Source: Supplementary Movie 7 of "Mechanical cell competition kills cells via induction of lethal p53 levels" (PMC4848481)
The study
The authors grow wild-type MDCK cells (a dog kidney epithelial line) together with MDCK cells in which the polarity gene scribble is silenced by a tetracycline-inducible shRNA (scribKD), and ask how the two populations affect each other.

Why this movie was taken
It is one of several live recordings of wild-type and scribKD clones plated at low density so that they can meet, this one followed for an extended time. Single panel: the grey transmitted-light image shows all cells; green is GFP in the scribKD cells (a nuclear GFP marker according to the methods); wild-type cells are unlabelled. The methods describe a 10x air objective at 37 °C and 5% CO2. The printed clock runs from 00:00 to 22:20, apparently hours:minutes, which over 68 frames is about 20 min per frame. No scale bar is visible in the first and last frames.

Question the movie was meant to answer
What happens to the position, shape, spacing and number of the green scribKD cells and their unlabelled neighbours over time, and does it change with contact between the two populations?

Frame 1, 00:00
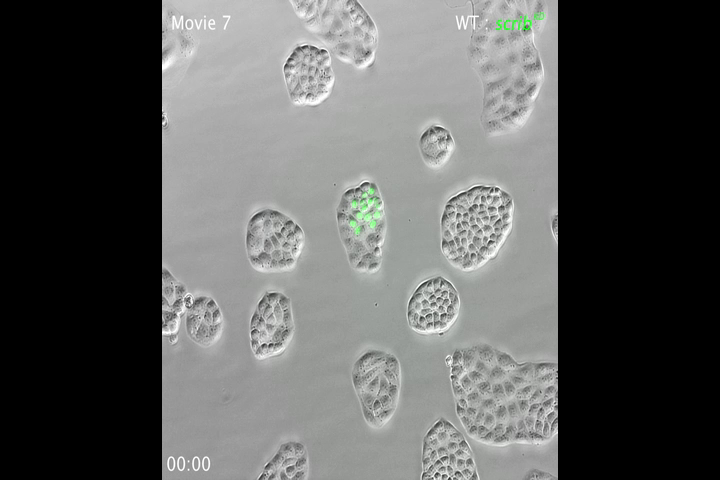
MDCK cells are kidney epithelial cells that grow as cohesive islands, held together by E-cadherin junctions and anchored to the substrate. Cells at an island's rim can extend lamellipodia and crawl, while junctions pass the resulting forces to the cells behind. Scribble is a basolateral polarity protein that helps keep the apical and basal sides distinct and supports junctions. In other work, scribble-deficient MDCK cells surrounded by normal neighbours are lost from the layer. The experiment asks how the two genotypes affect each other's movement, packing and survival, with open substrate still available to both.

Contact already exists at the start. A single island holds about 14 GFP-positive scribKD nuclei, grouped toward one end, and unlabelled, presumably wild-type cells border them and fill the other end. This movie therefore has no pre-contact baseline for this clone. The scribKD nuclei are rounded and separate, with no obvious fragmentation, so the clone looks intact, though nuclear GFP does not outline cell area. The surrounding all-unlabelled islands range from compact, with small, sharply bordered cells, to broad, flat sheets, so packing already varies without scribKD neighbours. These islands are useful internal controls. Knockdown level, polarity and direction of movement cannot be judged from one frame.

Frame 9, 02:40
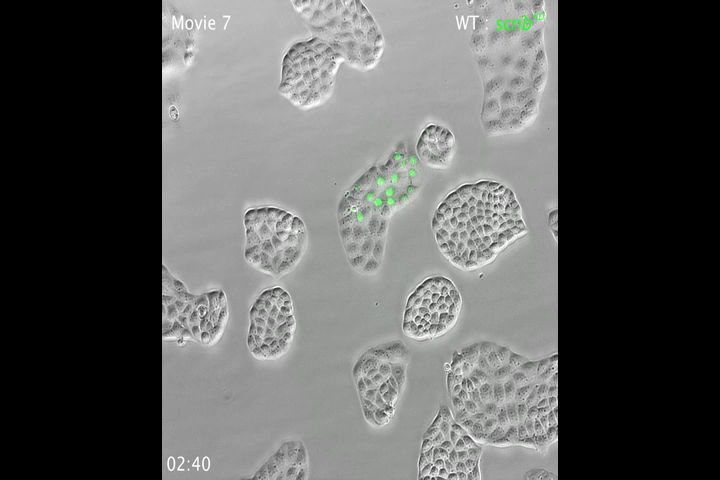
The scribKD end of the mixed island crawls outward while the wild-type end stays almost anchored, so the island stretches and bends rather than moving as a whole. The scribKD nuclei are already advancing by 00:20 to 00:40, and the spacing between neighbouring nuclei rises by roughly 40% before they reach the edge of a small compact island by 02:40. A scribKD cell sits at the tip behind a broad lamella, and other scribKD nuclei line the rim facing the larger island, while unlabelled cells line the opposite flank. The scribKD cells therefore appear to crawl themselves, though a push from the unlabelled cells behind them is not excluded. They look flatter and lower in contrast, as expected if lamellipodia pull on the substrate while junctions hold the group together. All-unlabelled islands reshape and fuse too, so spreading alone is not a scribKD effect.

One scribKD cell, at the clone's flank beside unlabelled cells, probably dies by apoptosis. Its nucleus becomes irregular around 01:00, then breaks into small GFP-bearing pieces around a refractile remnant. The layer stays closed around it, and the remaining nuclei look intact. A single death at the border is consistent with competition but cannot establish it.

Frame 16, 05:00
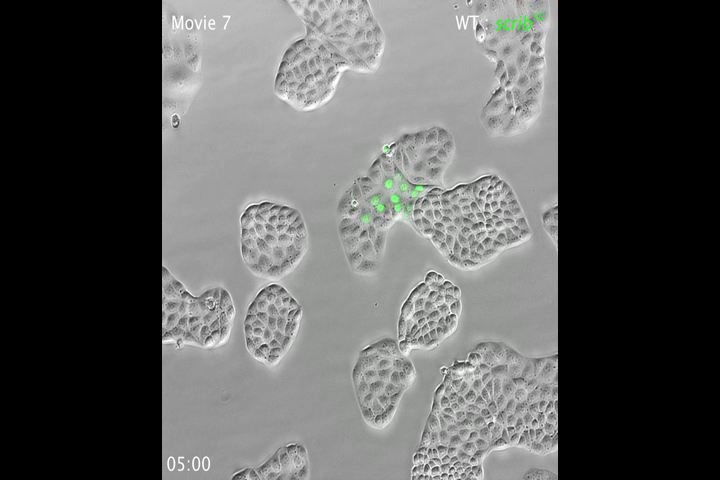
The scribKD clone loses its free front and is now hemmed in by unlabelled cells on several sides. The mixed island joins the small compact island by about 03:00 and the larger one by about 04:00. The small island flattens as it joins, while the larger one pushes a broad lobe into the clone. The scribKD nuclei nearest that lobe stop advancing, then shift back as its edge moves in, and some look narrowed or crowded. That fits mechanical compression, though contact inhibition of their lamellipodia could also halt them, and nuclear GFP cannot show cell area.

A second scribKD cell, beside the small island, rounds up at the free edge by 04:40 and is refractile with uneven GFP by 05:00. Detachment or death seems likeliest, but mitosis is not excluded. About a dozen scribKD nuclei still look intact.

All-unlabelled islands also meet and fuse, and one sheet's flank retracts abruptly around 04:20, so merging and edge collapse do not require scribKD cells.

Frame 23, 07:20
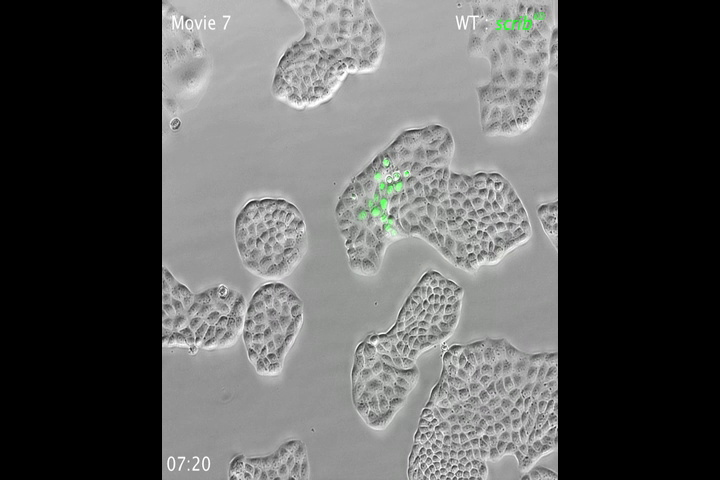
The scribKD clone is being compacted into a narrow band as unlabelled cells move in on it, yet its cells keep dividing. The larger island's lobe keeps advancing and has closed the gap with the small island by about 06:00. The lobe-facing scribKD nuclei retreat while those at the far flank barely move, so spacing shrinks from one side, and several nuclei lie stretched along the border. Lobe cells elongate toward the clone, which suggests active crawling rather than passive relaxation.

The scribKD cells trapped between the two islands fare worst. As the gap closes, from about 05:20, they become refractile; at least two nuclei are lost there and rounded GFP bodies remain at 07:20. They are probably dying or being extruded, in keeping with the crowding sensitivity of scribble-deficient MDCK cells reported elsewhere (PMC8137148).

Elsewhere in the clone, three nuclei are each replaced by a smaller pair: one toward the far flank by 06:20, after its GFP briefly spreads through the cell, one near the small island by 07:00, and one at the notch end by 07:20. These are probable mitoses. They restore about 13 intact nuclei from a low of about 10, and the extra nuclei account for part of the tighter spacing.

The earlier rounded scribKD cell has not drifted away; its GFP body is now enclosed as the margin moves outward.

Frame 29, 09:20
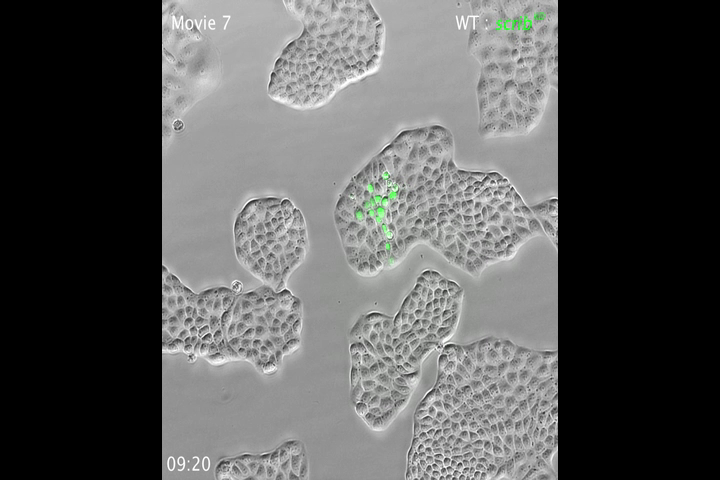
The unlabelled cells keep squeezing the scribKD clone, now also from the small-island side. That border of the clone, with its refractile bodies, shifts inward while the far-flank nuclei hold still, leaving a tighter core of intact nuclei. Division still adds cells: by 07:40 an enlarged nucleus in the core is replaced by two smaller ones. Only the tail lengthens. As cells on both sides fill the notch in the margin, its nuclei, including a recent daughter pair, string into single file, and the outermost, faintly labelled one moves outward with the edge. The tail is probably pinched and drawn along, though its own crawling could contribute.

Another scribKD cell, in the tail, turns refractile around 08:20, looks irregular by 08:40, and is a rounded GFP-bearing body by 09:20, probably dying or being extruded, since it stays rounded for an hour without splitting. In the former gap, the small bright GFP remnant disappears between 09:00 and 09:20, while the other remnants persist, so clearance has begun but is slow. About 13 nuclei still look intact.

The large island also bridges to another island on its far side by about 08:40, yet its lobe is not pulled back. Elsewhere, all-unlabelled islands join and spread without new refractile clusters at their seams, so fusion alone does not explain the losses.

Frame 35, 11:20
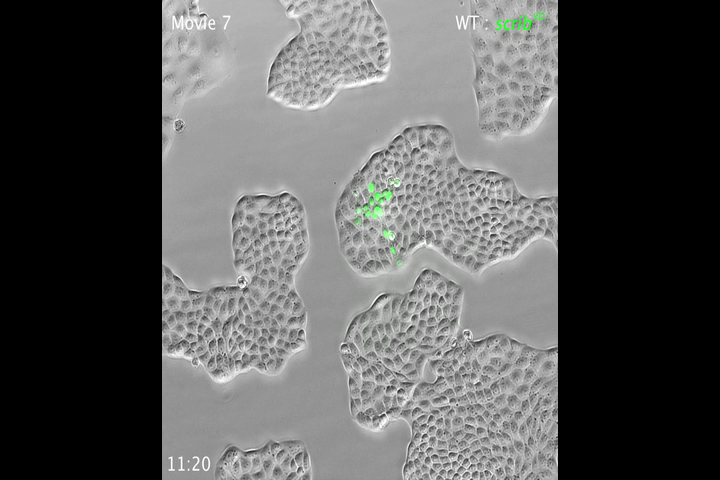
The scribKD clone is drawing apart into a tight core and a tail while division keeps up its numbers. Core nuclei shift slightly away from the larger island's lobe, and unlabelled cells fill the space behind them; the outer tail nuclei move the opposite way with the margin, while the tail's refractile remnant hardly moves. The far margin barely moves, so compaction is slower than before.

Two scribKD cells probably divide around 10:00. At the far flank, the GFP of one large nucleus becomes diffuse and two smaller nuclei separate, the lower one dimmer. On the lobe-facing side, another nucleus blurs at 10:00 and is a small pair by 10:20. About 15 nuclei look intact by 11:20, slightly more than at the start, so losses so far have been replaced even as the clone is squeezed. The rounded GFP body left by the cell that had detached near the small island vanishes between 09:40 and 10:00, leaving two refractile bodies at the lobe-side end; it was probably shed or cleared.

All-unlabelled islands also fuse: one neck widens into a continuous sheet, and elsewhere a second contact encloses a gap that then shrinks. Refractile cells gather at that latter seam, so fusion without visible scribKD cells can also accompany rounding or loss.

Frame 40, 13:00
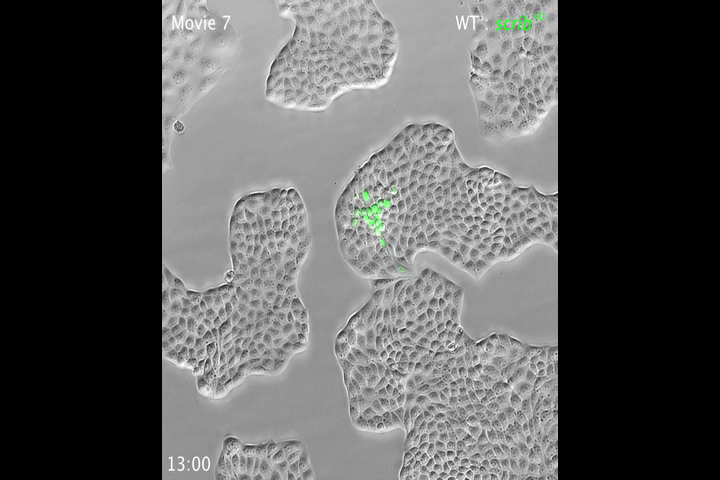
The scribKD clone is packing together along its length as most of the tail moves back toward the core. The inner tail nucleus, its GFP-bearing refractile neighbour and the next compact nucleus close the gap by 13:00, while core nuclei at the opposite end shift toward them. Only the outermost, faintly labelled nucleus stays with the outward-moving margin. The tail was probably still coupled to the core, and recoil, renewed pushing by unlabelled cells or both could return it; nuclear GFP cannot separate these.

The mixed island's unlabelled rim first touches the all-unlabelled island below by about 12:20 and lies broadly against it by 12:40. The tail has barely moved by then, and most of its return falls between 12:40 and 13:00. A push or a change in tension from the new contact is therefore a plausible trigger, though one coincidence cannot prove it.

The flank nuclei from the recent division stay distinct, and no new scribKD death is clear, though overlap prevents a firm count and the largest, brightest core nucleus can no longer be picked out at 13:00. At the lobe-side end, two refractile bodies are reduced to one by 11:40, suggesting slow clearance or shedding. The gap enclosed in the neighbouring all-unlabelled sheet closes too.

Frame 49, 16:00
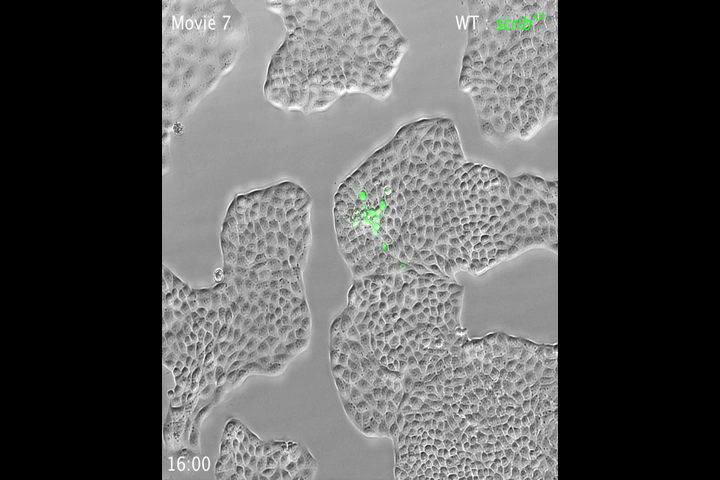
The scribKD clone is still losing ground, with its GFP-covered area down by about 15%, and losses may now be reaching more of it. Nuclei on the lobe side shift a little further toward the far flank, while the flank itself hardly moves. Refractile bodies with uneven GFP sit at the core's tailward end from about 13:20, beside the returned tail cells, and a rounded body is still there at 16:00, too long for an ordinary mitosis. From about 15:20, granular bodies with patchy GFP also replace discrete nuclei on the far flank. Both suggest death or extrusion beyond the original pinch point, although overlap with living nuclei is possible. The brightest nuclei at the core's edge persist.

The mixed island zips onto the all-unlabelled sheet below, mainly from 13:20 to 15:00, and unlabelled cells stretch along the seam. The faint outer scribKD nucleus is caught there, so it no longer lies at a free edge. The compact tail nucleus also moves away from the core again after about 15:00, so these two scribKD cells become isolated among unlabelled ones.

A neighbouring all-unlabelled island sends out a migrating finger, fastest after 14:40, with elongated cells behind a thin lamellipodium. Such directed, strained movement therefore needs no visible scribKD cells; the sustained compaction remains specific to the clone here.

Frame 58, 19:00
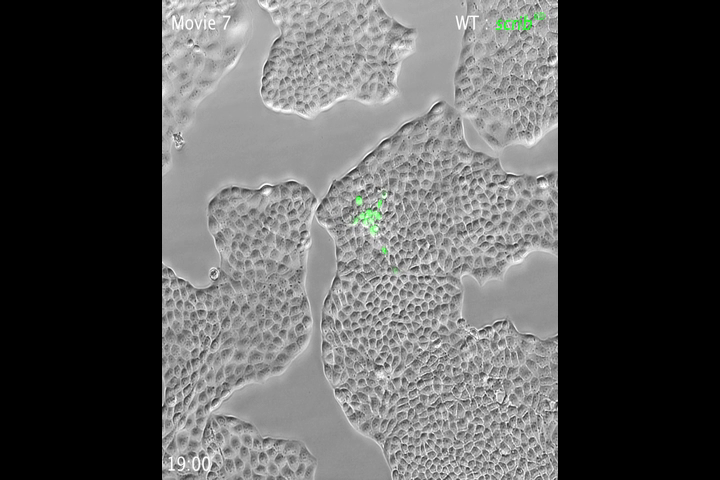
The scribKD clone is shrinking only slowly now and does not re-expand, even as the tissue beside it moves outward. Unlabelled cells between the clone and the nearest free margin push out a pointed front, mainly from 16:40 to 18:00, and touch the opposing all-unlabelled island by about 18:40. The scribKD nuclei barely follow, and the core becomes slightly rounder. Continued crowding, contact inhibition or poor cell health could hold it there; nuclear GFP cannot separate them.

Even in this confined state a scribKD cell probably divides: on the lobe side, a bright nucleus becomes elongated and diffuse at 17:40 and is replaced by two smaller ones at 18:00. The core is thus not uniformly dying. The granular bodies on the far flank become less conspicuous, perhaps through clearance or shedding, while the rounded, refractile body at the tailward end persists throughout, which fits a dying or extruded cell rather than a mitosis.

The seam with the sheet below relaxes: its stretched unlabelled cells become compact, leaving little visible boundary beside the faint isolated scribKD nucleus. The mixed island also meets another all-unlabelled island near its far tip, first by about 18:00, and elsewhere the migrating finger's tissue joins its neighbour. Unlabelled cells thus integrate across contacts while the scribKD core stays confined.

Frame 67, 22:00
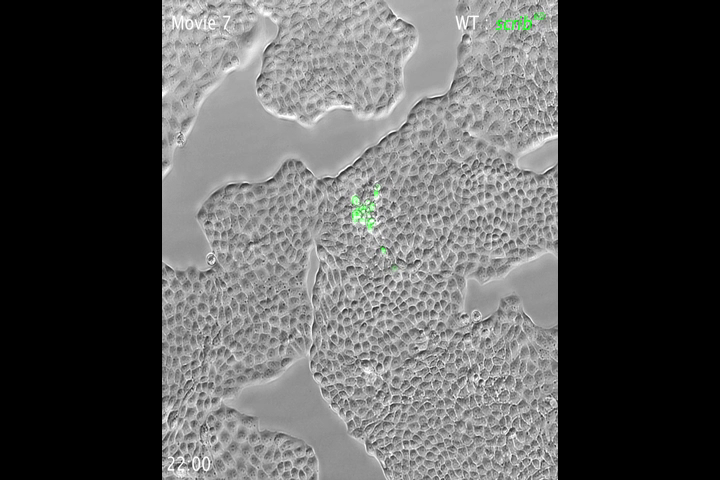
The scribKD clone has gone from being squeezed to apparently failing as a group. Its footprint barely changes, but from about 20:40 more cells become rounded and granular, with GFP in bright-rimmed bodies. A flank cell nearest the opposing island, whose nucleus was still compact at 20:00, becomes rimmed by 20:40 and looks like a refractile ring by 22:00, as its GFP spreads and dims. Earlier scribKD divisions split within about 20 to 40 min, so a state lasting over an hour makes death or extrusion the likeliest reading. The rounded body at the tailward side of the core also persists, although overlap obscures individual fates. The two isolated tail nuclei hardly move and keep compact GFP outlines, so failure is concentrated in the packed core.

Around the clone, unlabelled cells turn the point contact into a broad seam, mainly between 19:20 and 20:40, and the cleft below narrows as neighbouring cells elongate. They also fuse widely with another all-unlabelled island by about 21:00. The core drifts slightly toward the first seam, probably carried by this tissue. Those seams lack a comparable persistent cluster, so the damage tracks the confined scribKD cells; that fits crowding sensitivity but does not prove it.

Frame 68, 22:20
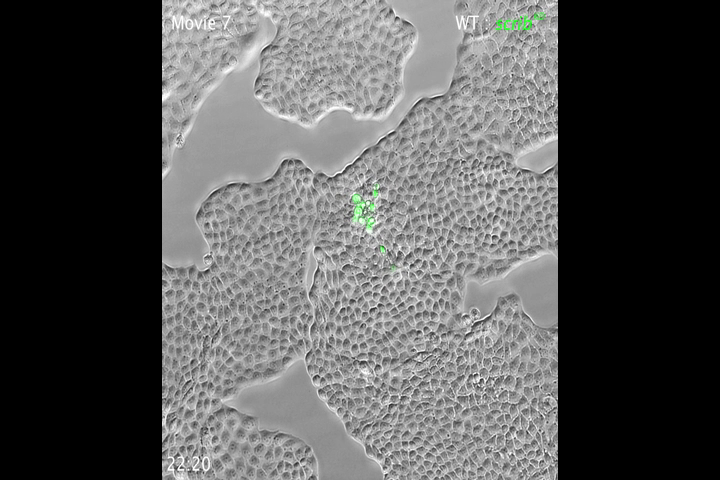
The scribKD clone ends the movie as a confined, failing cluster, and this last 20 min brings little further change. Its footprint holds and no nuclei spread back out. Rounded, refractile GFP bodies stand out more separately within the core, which fits cells losing cohesion as they die or are extruded. The flank cell that looked like a ring at 22:00 is now more evenly filled with GFP, so the ring may have been partly a focus or rotation effect, but the cell remains rounded. The two isolated tail nuclei barely move and stay compact, and the surrounding unlabelled layer stays closed and polygonal.

Over the whole movie, roughly 14 separate scribKD nuclei first spread, then compacted once unlabelled tissue closed in. Early losses were offset by divisions, so about 15 intact nuclei were present at 11:20; afterwards only one further division is clear while rounding and probable death spread through the core. That order fits compaction sensitising scribKD cells to elimination. With one clone, no pre-contact baseline and no death marker, the movie cannot separate crowding from other contact effects or knockdown-related ill health.

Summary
MDCK islands crawl by lamellipodia at their rims, and junctions pass force inward. This lets unlabelled, presumably wild-type, cells merge into continuous sheets. The scribKD clone, about 14 separate nuclei at 00:00, already touched unlabelled cells. From the first 20 to 40 min until 02:40 it advanced and spread, with scribKD cells at its leading tip, while one flank cell probably died. After its island joined two others by about 04:00, unlabelled cells from the larger island elongated and moved toward the clone. Its nuclei retreated from that side and packed into a band by 07:20. Rounded, refractile GFP bodies appeared between the merging islands from 05:20. The clone nevertheless kept cycling: four probable divisions between 06:00 and 07:40 and two near 10:00 brought it back to about 15 intact nuclei by 11:20. A tail of nuclei lengthened, moved back toward the core mainly between 12:40 and 13:00, then lost its two outermost nuclei again to the surrounding tissue. Refractile bodies at the core's tailward end appeared from 13:20 and granular ones on the far flank from 15:20. Shrinkage slowed by 19:00, although unlabelled tissue kept spreading and fusing, and another scribKD cell probably divided at 18:00. After 20:40 rounding spread through the core, and by 22:20 most remaining GFP lay in a tight cluster of probably dying or extruding cells.

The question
Partly answered. Position, spacing and nuclear shape clearly change: scribKD nuclei spread early, then crowd together, some elongated at the border, after wider unlabelled contact (00:00, 07:20, 11:20). They stay confined while later becoming rounded or fragmented (19:00, 22:20). Unlabelled cells advance, surround them and form polygonal sheets, increasing in number within view. The number of intact scribKD nuclei falls from about 14 to 10, recovers by division to about 15 at 11:20, and later declines, though overlap and fragments prevent an exact final number. The timing links compaction to broader contact, but the clone touched unlabelled cells from the start, and this movie shows no isolated scribKD clone for comparison. In companion recordings, labelled scribKD cells grown only with other scribKD cells keep spread-out nuclei through confluence, and a clone contacted on one side persists while a surrounded one dwindles. That supports dependence on being surrounded, but the cause of each death here remains unproven.

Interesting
1. Squeezing is one-sided: lobe cells elongate toward the clone while its far flank barely moves (05:00–09:20). Unlabelled cells may migrate directionally toward scribKD cells, although ordinary island spreading could contribute. Confidence is moderate. Membrane labels, traction-force microscopy and matched wild-type-only collisions would test this.

2. The clone divides while being squeezed, with at least seven probable divisions (06:00–18:00). Six precede 11:20, so division first balances loss; later loss exceeds it. Daughters add to the crowding, so some compaction may be self-made. Confidence is high for the early nuclear splits, moderate for the one at 18:00. Tracking with a histone marker and a cell-cycle reporter would give birth and death rates against local density.

3. The tail's return to the core mostly follows first contact with the island below (12:20–12:40), so that contact could trigger it by pushing or by changing tension; stored junctional tension is an alternative. The movement is clear, its cause is not. E-cadherin imaging and laser cuts between tail and core would distinguish these.

4. Fates of GFP bodies differ. Some remnants vanish between 09:00 and 11:40, while others stay for hours within or above the closed layer, and two isolated tail nuclei stay compact to the end although the packed core fails. Clearance may lag behind elimination, and packing among scribKD cells may matter more than contact alone. Confidence is moderate, since single-plane images cannot place bodies in depth. Confocal z-stacks with caspase and membrane reporters would show whether cells are extruded, engulfed or retained, and whether they die before leaving.

